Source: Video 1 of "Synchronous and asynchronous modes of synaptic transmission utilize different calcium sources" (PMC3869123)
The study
The authors combine paired patch clamp recording with live calcium imaging in zebrafish larvae (72–96 h post-fertilization) to ask which calcium sources serve synchronous and asynchronous transmitter release.

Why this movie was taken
It is the untreated control, to be compared with a neuron in which P/Q-type calcium channels are blocked by ω-conotoxin GVIA. One caudal primary (CaP) motor neuron is filled through the patch pipette with the calcium indicator Fluo-5F (shown in grey, brighter when calcium rises), with 0.5 mM EGTA in the pipette, and stimulated at 100 Hz. A dot in the frame marks the stimulation; its duration is not stated. Single panel, single spinning-disc confocal plane, about 33 ms per frame; the printed clock runs from 0.299 to 33.167 s. Scale bar 10 µm. With the 40× objective the plane usually includes soma, axon initial segment, axon with its major branch point, and synaptic boutons; none is labelled in the frames.

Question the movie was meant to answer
Does calcium change in the different parts of the motor neuron during and after 100 Hz stimulation, and if so where and when?

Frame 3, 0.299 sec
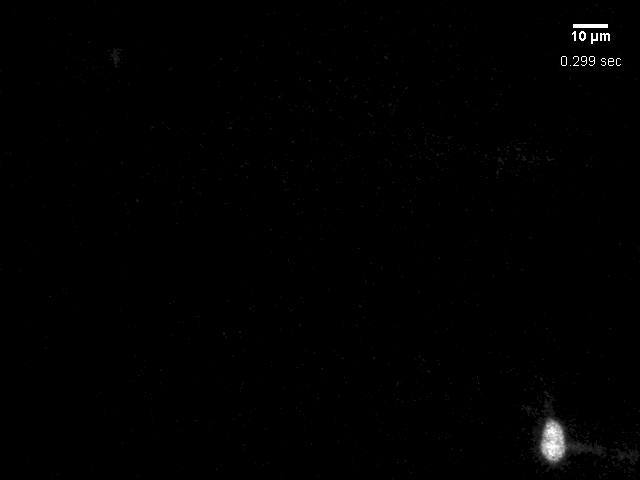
A caudal primary (CaP) motor neuron drives fast muscle in the larval zebrafish trunk. Its soma sits in the spinal cord, and its axon leaves the cord and branches over the muscle, forming boutons that release acetylcholine. Normally, each action potential starts near the axon initial segment and travels to the boutons, where voltage-gated calcium channels, mainly P/Q-type at this synapse, open for about a millisecond. The brief local calcium rise triggers synchronous release; in many synapses, calcium left over during fast trains supports delayed, asynchronous release. The 100 Hz train will test where calcium accumulates and how long it persists, with 0.5 mM EGTA and Fluo-5F itself adding to the cell's buffering.

The neuron appears to be at rest: no stimulation dot is present, and only the soma, about 12 µm long, is bright. That brightness probably reflects its large dye-filled volume beside the pipette rather than high calcium. A faint process leaves one pole, possibly the initial segment, and a streak at its side could be the pipette or another neurite. Axon and boutons are barely detectable, as expected of thin processes holding a fairly low-affinity indicator at resting calcium; the dim patches far from the soma may be parts of the arbor.

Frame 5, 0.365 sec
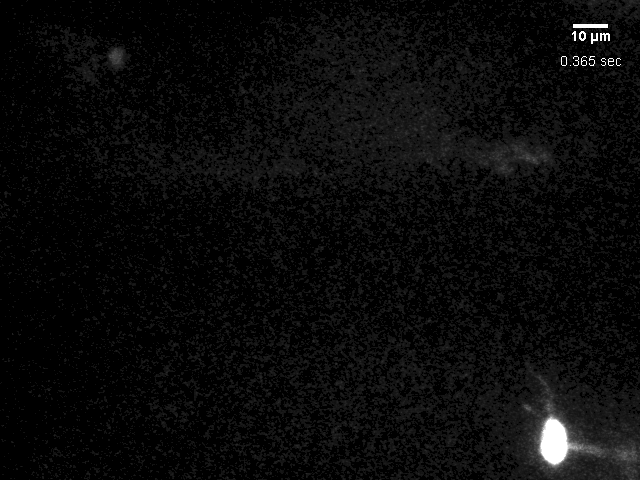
The motor neuron has probably not started firing: no stimulation dot is present, and everything brightens together within 66 ms, including cell-free background and the streak beside the soma. That most likely reflects excitation light reaching full strength rather than calcium entry, so this frame is the better resting baseline. A train at 100 Hz could deliver about six spikes in this time, but calcium entering through the neuron's channels should brighten its own membrane-rich thin processes, not the surrounding tissue. A small early calcium rise cannot be excluded.

The neuron's proximal anatomy is now clearer. A thin, curved process leaves the soma for roughly 15–20 µm and then fades, probably the axon initial segment or a dendrite leaving the confocal plane. The faint elongated patches about 80 µm away may be axon branches and boutons, or autofluorescent tissue; a response to stimulation would help decide. The soma now saturates the display, which could hide a later calcium rise there.

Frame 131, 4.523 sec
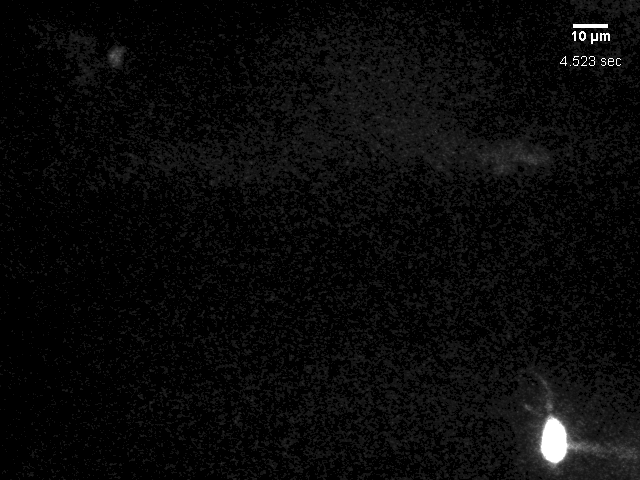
The motor neuron stays at rest for these four seconds: no stimulation dot appears, and neither the soma's process nor the faint distant patches show a sustained rise in Fluo-5F signal beyond frame-to-frame flicker. At a resting membrane potential, voltage-gated calcium channels are almost all closed, and pumps and exchangers normally offset the small leak, so cytosolic calcium probably sits near 0.1 µM. Fluo-5F, with an affinity around 2 µM, is then mostly unbound and dim. Isolated spontaneous spikes could still escape detection, and the saturated soma cannot report small changes.

The brightness reached at 0.365 s has simply held, background included, which supports the earlier reading that the light had come on fully, rather than that calcium had entered. The patches far from the soma dim slightly at most, perhaps from bleaching or focus drift, and remain unidentified. This steady baseline means that a later, localized rise during the train could be credited to firing.

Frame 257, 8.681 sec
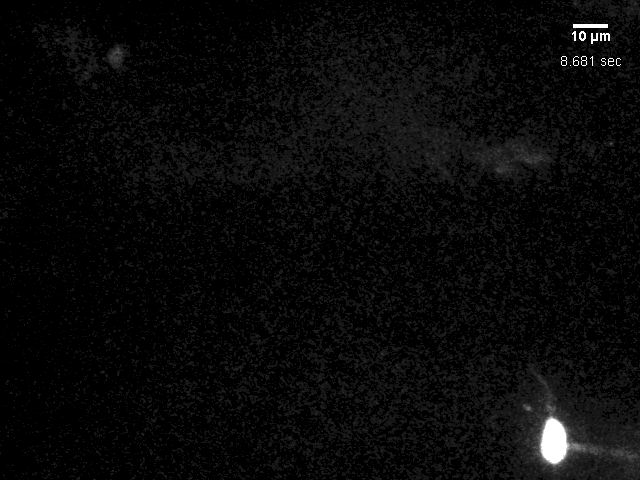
The motor neuron remains at rest for another four seconds. Neither the curved process leaving the soma nor the distant patches show a rise in Fluo-5F, and no stimulation dot has appeared. A faint pinpoint speck beyond the patches is present only at the latest moment; it is probably noise, and nothing in the neuron changes with it.

With more than eight seconds and no rise, calcium leak and extrusion are probably balanced in the parts that can be read, although the saturated soma still cannot report small changes. The distant patches keep their shape but continue a slow, smooth fade of roughly 0.5 to 2% per second, shared by the curved process and the background. That shared fade fits bleaching rather than calcium leaving one compartment. Dim, slowly bleaching signal suits either dye-filled axon branches at resting calcium or autofluorescent tissue, so only a response to the train could separate these.

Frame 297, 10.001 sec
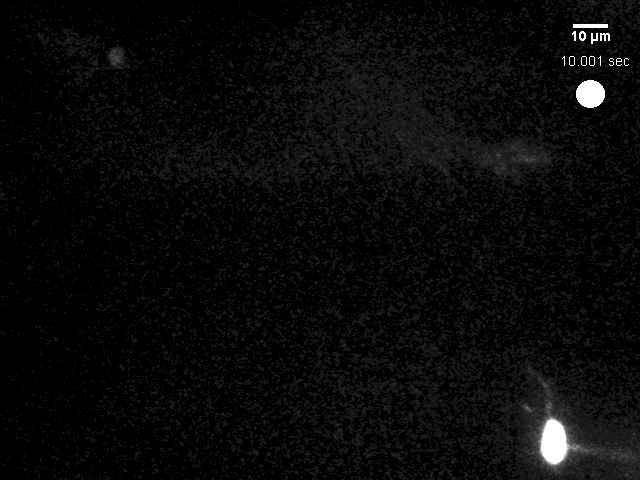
The motor neuron's 100 Hz train has just begun: the stimulation dot is on at 10.001 s and still absent at 9.935 s, and no clear calcium rise can be seen yet. The curved process beside the soma and the distant patches stay within their earlier flicker, and the saturated soma shows no change.

Because the start falls within that 0.07 s, the neuron may have received anywhere from one to about seven stimuli. Each spike would open calcium channels for about a millisecond, and the entering calcium would be diluted and captured by EGTA, the cell's own buffers and the dye. A few spikes would then leave too little bulk calcium for low-affinity Fluo-5F to show in such dim, thin processes, even if calcium beside open channels were already triggering release. Alternatively, no spike may yet have been evoked when this frame was exposed.

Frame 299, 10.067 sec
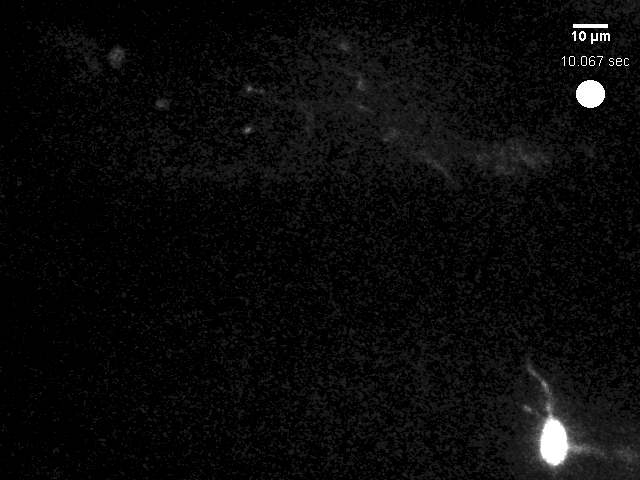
The motor neuron is now firing, and calcium is rising almost together near the soma and in its distant arbor. Within 66 ms, time for about six or seven stimuli, Fluo-5F brightens in the curved process and a short neurite beside the soma. Thin branch segments and small spots, probably boutons, emerge up to about 150 µm away, while a stouter segment at the soma-facing end of the arbor, about 85 µm away, brightens only faintly. Cell-free background stays level, so this is not a change in illumination. Calcium diffusing from the soma would take far longer to travel that far; spikes probably propagated down the axon and opened local calcium channels in each compartment, faster than buffers and pumps could clear the calcium. The dark stretch between probably lies outside the confocal plane.

The soma's surrounding glow grows slightly, but saturation prevents a firm reading. The earlier candidate arbor needs correcting: the broad patch nearest the soma does not brighten and is probably autofluorescent tissue, while the real branches appear beyond it.

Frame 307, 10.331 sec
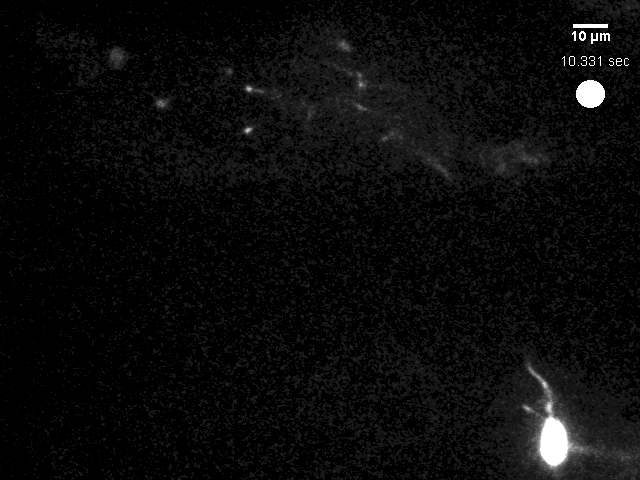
The motor neuron keeps accumulating calcium as the train continues, with about 26 more stimuli due in this 0.26 s. Fluo-5F climbs gradually rather than jumping, in the curved process, the short neurite beside the soma and the distant arbor. With only 10 ms between spikes, each influx probably adds to calcium that buffers and pumps have not yet cleared. No plateau is evident, so entry still seems to exceed removal.

Two compact distal spots are now the brightest parts of the arbor. They are probably boutons with dense calcium channels, although greater dye volume or better focus could also make them stand out. Thin branches joining other spots also become clearer, so the rise is not confined to putative release sites. The soma's glow and saturated area expand slightly, suggesting that somatic calcium is rising too. The streak beside the soma does not brighten in step, which favours the pipette over a neurite.

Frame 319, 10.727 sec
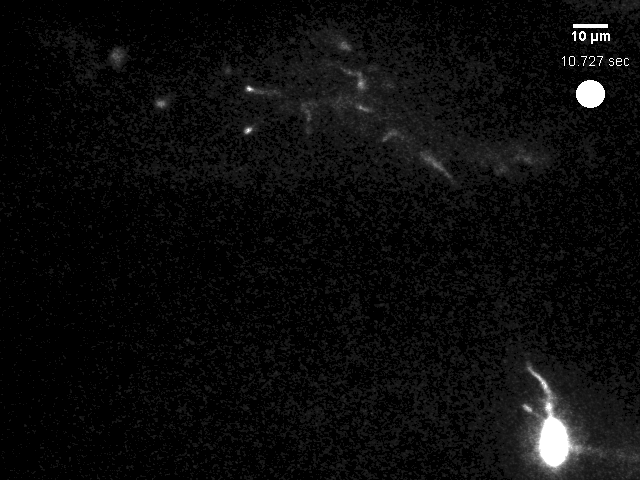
The motor neuron keeps gaining calcium everywhere it can be read as about 40 more stimuli arrive. Fluo-5F rises by roughly a fifth in the curved process and the two compact distal spots, more slowly than in the first 0.3 s, as expected when extrusion begins to catch up with a steady influx per spike. The soma's bright area and glow also grow.

The stout axon segment at the soma-facing end of the arbor behaves differently. It hardly brightened while the finer branches beyond it were lighting up, and only now starts to climb. Spikes should pass this trunk before they reach the boutons, so late arrival cannot explain its lag. It probably admits less calcium per volume of cytoplasm, having less membrane and perhaps fewer channels, or it depends partly on a slower source.

The broad autofluorescent patch stays constant, and no compartment declines, so calcium entry still exceeds removal throughout.

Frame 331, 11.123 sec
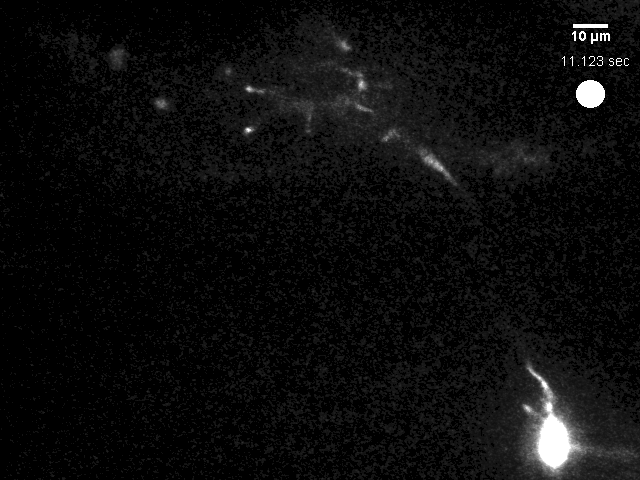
The motor neuron's axon trunk has entered a second, faster phase of calcium rise after about 1.1 s of firing. Over roughly 40 more stimuli its Fluo-5F climbs about twice as fast as in the previous interval, whereas the putative boutons and the curved process still rise, but at a slowing pace.

This acceleration is hard to explain by volume alone: a thick compartment filled by a constant influx should rise fastest at first and then slow. It suggests that something is added once calcium has built up, perhaps release from stores inside the axon, as has been proposed for frog motor terminals during high-frequency firing (PMC6379310), or growing entry per spike. The movie cannot tell these apart. The trunk lies about 80 µm from the soma, too far for somatic calcium to diffuse in a second.

A faint tail running from the trunk toward the soma also begins to brighten, so the shaft takes part. The trunk looks broader, but the arbor shifts sideways by less than 0.1 µm, so sideways movement is not the cause; a small focus change remains possible.

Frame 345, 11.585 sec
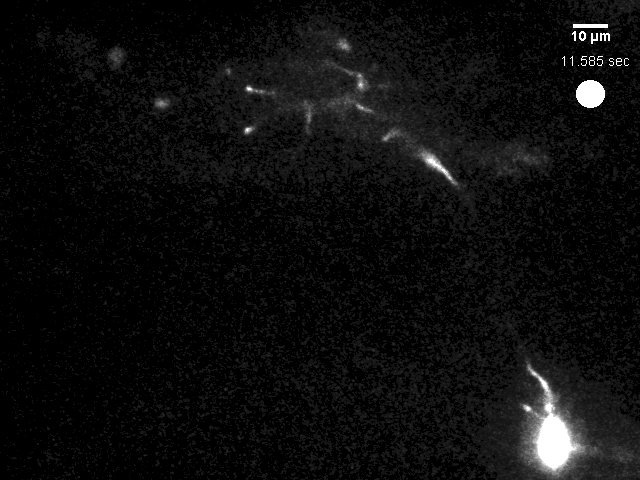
The motor neuron's axon trunk continues its late calcium surge after about 1.6 s of firing, and the putative boutons are still gaining too. Over roughly 46 more stimuli Fluo-5F in the stout segment climbs steeply until its core reaches the display limit and outshines the compact distal spots, while its tail toward the soma brightens with it. The distal spots rise by about a tenth, the soma's glow widens, and the curved process changes little.

The trunk and its tail rise together, as a shared late source along this stretch of axon would predict, whether stores inside it or channels in its membrane. The boutons' slowing gain fits influx nearing balance with extrusion, but part of it could also be calcium spreading in from neighbouring shafts. Partial channel inactivation or failure of some spikes to invade the terminals could also slow it; this movie cannot separate these.

Brightness cannot rank absolute calcium between compartments, because dye volume and focus differ.

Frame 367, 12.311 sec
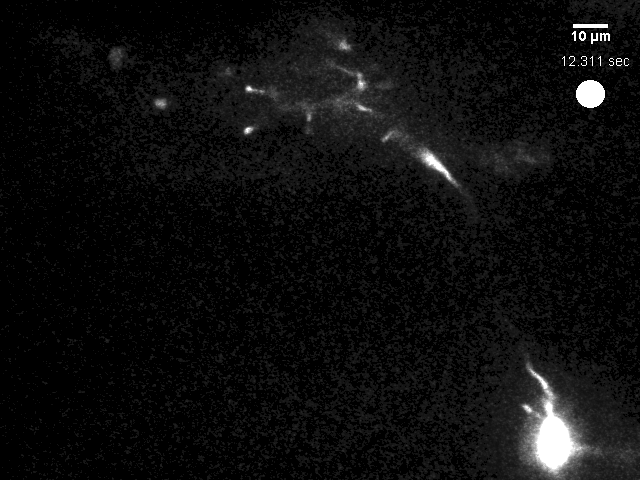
The motor neuron is still gaining calcium throughout after about 2.3 s of firing, with roughly 73 more stimuli due in this interval, but the trunk's surge is now slowing. Fluo-5F in the stout segment rises at less than half its previous rate, although its core is partly at the display limit. The putative boutons and the branches joining them brighten by about 7 to 15%, so entry, release or spread of calcium there still exceeds removal.

The tail from the trunk toward the soma keeps brightening and curves into the previously dark stretch, while a faint strand now continues beyond the curved process toward it. This makes the curved process more likely to be the proximal axon than a dendrite, and supports the earlier idea that the connecting axon lies mostly outside the confocal plane. Its blurred signal becomes detectable as calcium rises along it, so the axonal shaft takes part in the response as well as the terminals.

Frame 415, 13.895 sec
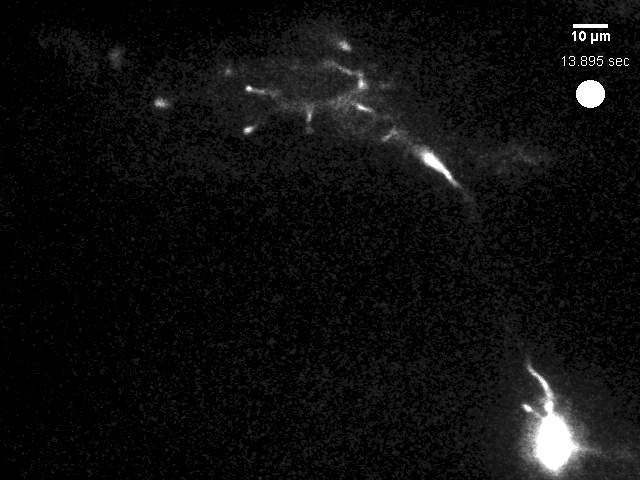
The motor neuron is still firing after about 3.9 s, and calcium is approaching its ceiling in every readable compartment. Over roughly 158 more stimuli Fluo-5F still rises, but slowly: by about 15 to 20% in the branches just beyond the trunk, by somewhat less in the trunk and most distal spots, and hardly at all in one compact spot and the curved process. The trunk's saturated core widens, which hides part of its gain. The soma's glow also widens slightly.

The rise is much slower than in the first second, so removal by pumps, exchangers and probably mitochondria now nearly matches supply; EGTA, once largely loaded, would offer little further buffering. The branches nearest the trunk gain most, as expected if calcium from the trunk's late surge spreads into them or if the same process reaches them later, though local entry alone could also do this.

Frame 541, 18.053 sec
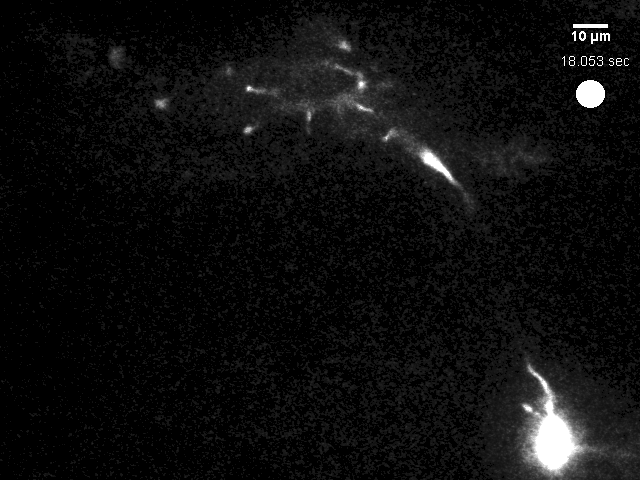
The motor neuron has settled into a sustained high-calcium state after about 8 s of firing, but its compartments now part company. Over some 416 more stimuli the trunk, curved process and soma hold or still gain slightly, while most distal putative boutons lose roughly 5 to 15% of the Fluo-5F they had gained, mostly after 16 s.

The autofluorescent patch stays level and the spots keep their size and place, so sideways drift or dimmer illumination is an unlikely cause; a small focus change or faster bleaching of dye in these small compartments could contribute. Otherwise, calcium supply to the boutons is probably waning, through partial channel inactivation or failure of some spikes to invade fine branches, or removal is growing stronger. Many spikes probably still arrive, because complete failure should have let calcium fall further, although slow clearance could hide a recent failure. In many synapses lasting bulk calcium supports asynchronous release, which this movie does not measure.

The trunk's core is at the display limit, so further gains there cannot be seen.

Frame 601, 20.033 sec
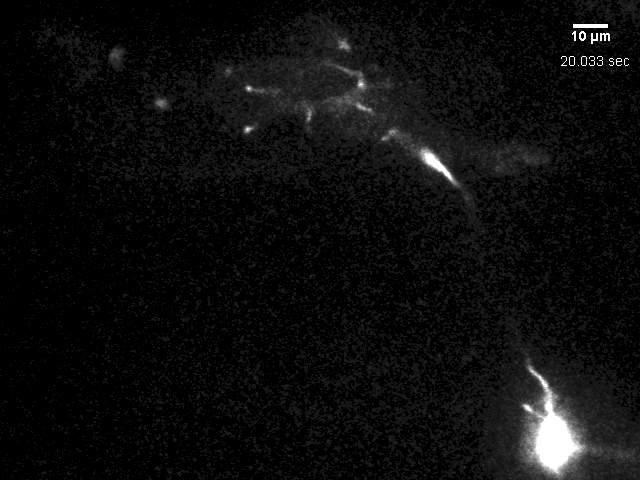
The motor neuron's train has just ended, but its calcium has not yet fallen clearly in response. The stimulation dot is on at 19.967 s and gone at 20.033 s, so the train lasted about 10 s, or roughly 1,000 stimuli. Without further spikes, voltage-gated channels should close within milliseconds, yet at most 0.07 s later the trunk, curved process and putative boutons are still bright. Pumps, exchangers and mitochondria must now remove a large load.

During the last two seconds of firing the putative boutons and fine branches kept losing Fluo-5F signal, by about a tenth of their gain, while the trunk and curved process lost only a few per cent and the soma's glow barely changed. The autofluorescent patch stayed level, which argues against illumination and general bleaching. The boutons' supply of calcium was therefore probably already waning before the stimulus stopped, although focus or local bleaching of dye may add to this. Saturation could hide an early fall in the trunk core or soma.

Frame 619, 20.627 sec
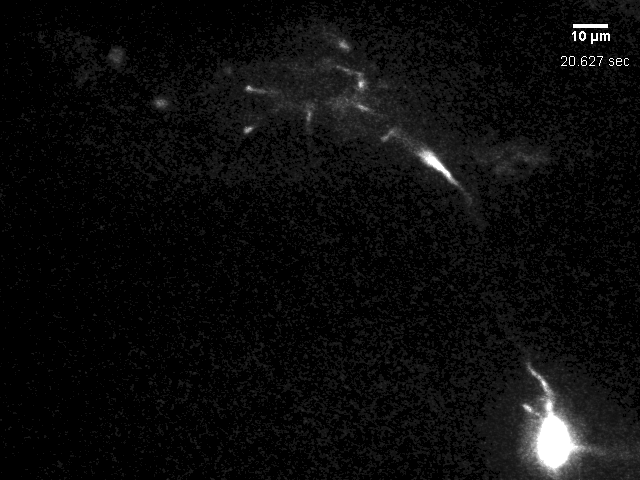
The motor neuron has begun to clear its calcium load, in every readable compartment at once. By about 0.6 s after the last stimulus, Fluo-5F has lost roughly a quarter to a third of its gain in the curved process and the short neurite beside the soma, about a fifth in most putative boutons and fine branches, and about a tenth in the trunk, whose saturated core narrows. The soma's bright area shrinks by close to a third of its gain as well, so somatic calcium is probably falling promptly too.

With spike-driven entry over, pumps and exchangers now outpace the remaining leak. The fall starts when the train stops and the autofluorescent patch stays level, so bleaching or dimmer illumination cannot explain it. The trunk's smaller loss fits a thicker shaft with less membrane per volume, or calcium still being released inside it, but its saturation exaggerates the contrast. The arbor stays well above its resting signal; in many synapses such residual calcium sustains asynchronous release, which is not measured here.

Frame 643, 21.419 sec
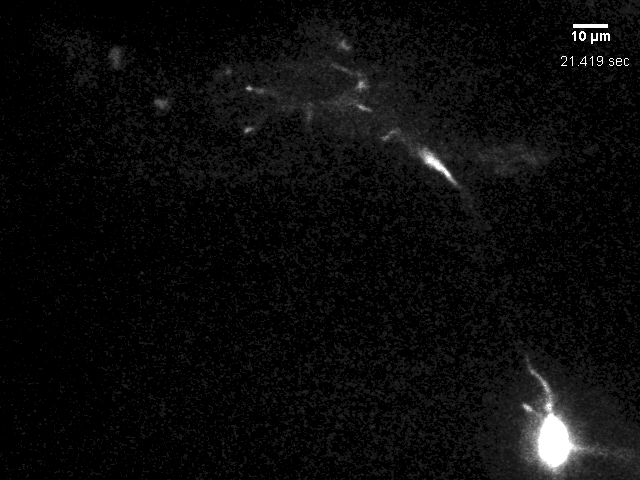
The motor neuron keeps clearing calcium, and the thick trunk now clearly lags behind the rest. By about 1.4 s after the last stimulus, Fluo-5F has lost close to half of its gain in the curved process and the neurite beside the soma, and about a third in the putative boutons and fine branches, but only about a quarter in the trunk. The trunk's core is still partly at the display limit, which exaggerates this lag, but its unsaturated tail has also faded little, so the slowness probably belongs to this stretch of axon.

Thin processes have more membrane pumps and exchangers per volume of cytoplasm, so they should empty sooner. A slow release from stores in the trunk would have the same effect. The soma's bright area has shrunk by about half of its gain, which gives no sign of a slow soma, though saturation makes that measure crude. The arbor remains above its resting signal, so residual calcium persists for more than a second without spikes, probably replenished from loaded buffers and mitochondria.

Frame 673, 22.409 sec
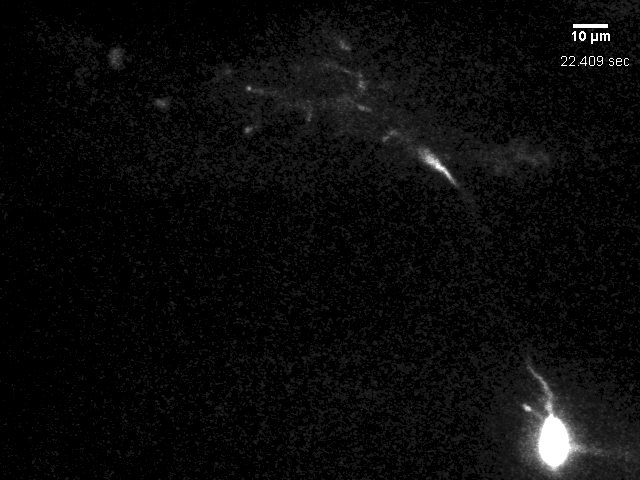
The motor neuron's trunk is now visibly losing calcium, about 2.4 s after the last stimulus. Its bright core narrows and falls mostly below the display limit, so its decline can be read more directly than before; it still holds over half of its gain, more than most fine branches. Putative boutons and thin branches fade further, including the two compact distal spots, while the broad autofluorescent patch roughly holds, which argues against bleaching or dimmer illumination as the main cause.

The fall is gradual, with no abrupt step. Plasma-membrane pumps and exchangers are probably still working against calcium released from buffers and mitochondria. Because Fluo-5F has low affinity, the signal remaining in the trunk suggests that its calcium is still well above rest. Diffusion into neighbouring thin branches may help empty it, but could move calcium only a few micrometres in this time.

The curved process has now lost more than half of its gain. The soma's glow keeps shrinking over the same seconds, although its saturation prevents an exact time course.

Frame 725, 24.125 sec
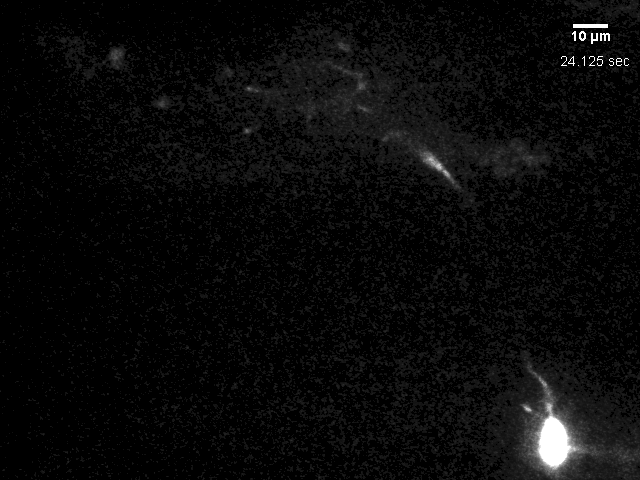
The motor neuron keeps clearing calcium about 4.1 s after its last stimulus, and the trunk has nearly caught up with the finer branches. Fluo-5F falls gradually in the trunk, whose core drops below the display limit and thins into a dimmer, patchy strand holding about 40% of its gain. Putative boutons and fine branches are faint but still hold roughly 35 to 45%, and the curved process and soma about 30%. The broad autofluorescent patch nearly holds, so calcium removal remains a better explanation than bleaching.

The decline is slowing everywhere, although no compartment has returned to its starting level. Plasma-membrane extrusion normally slows as free calcium falls, mitochondria often return stored calcium after a train (in mouse motor terminals through their sodium/calcium exchanger, PMC4085874), and EGTA, with its high affinity, should give up most of its calcium only as free calcium nears rest. Together these probably draw out the tail.

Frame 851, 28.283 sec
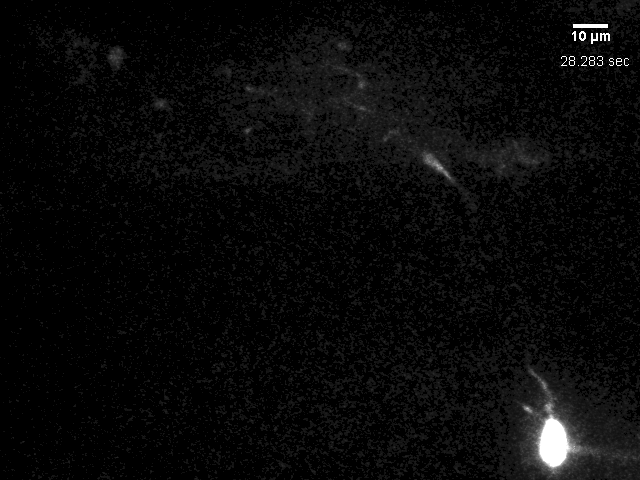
The motor neuron is now in a slow late phase of recovery, about 8.3 s after its last stimulus. Over these four seconds Fluo-5F falls modestly and smoothly in the trunk, the putative boutons, the fine branches and the curved process alike. The trunk no longer lags: it and most boutons both keep roughly a quarter to a third of the signal they had gained by the end of the train, and the parts near the soma keep about a fifth.

Extrusion is normally slower at low calcium, and mitochondria and EGTA may now be returning stored calcium, both of which would stretch the tail. All compartments are still brighter than before the train, some distal spots more than twofold. The excess is shared by boutons, trunk, curved process and soma, so residual calcium is the simplest single cause. A focus shift bringing more resting dye into the plane could add to it in the arbor, but would hardly raise every part together.

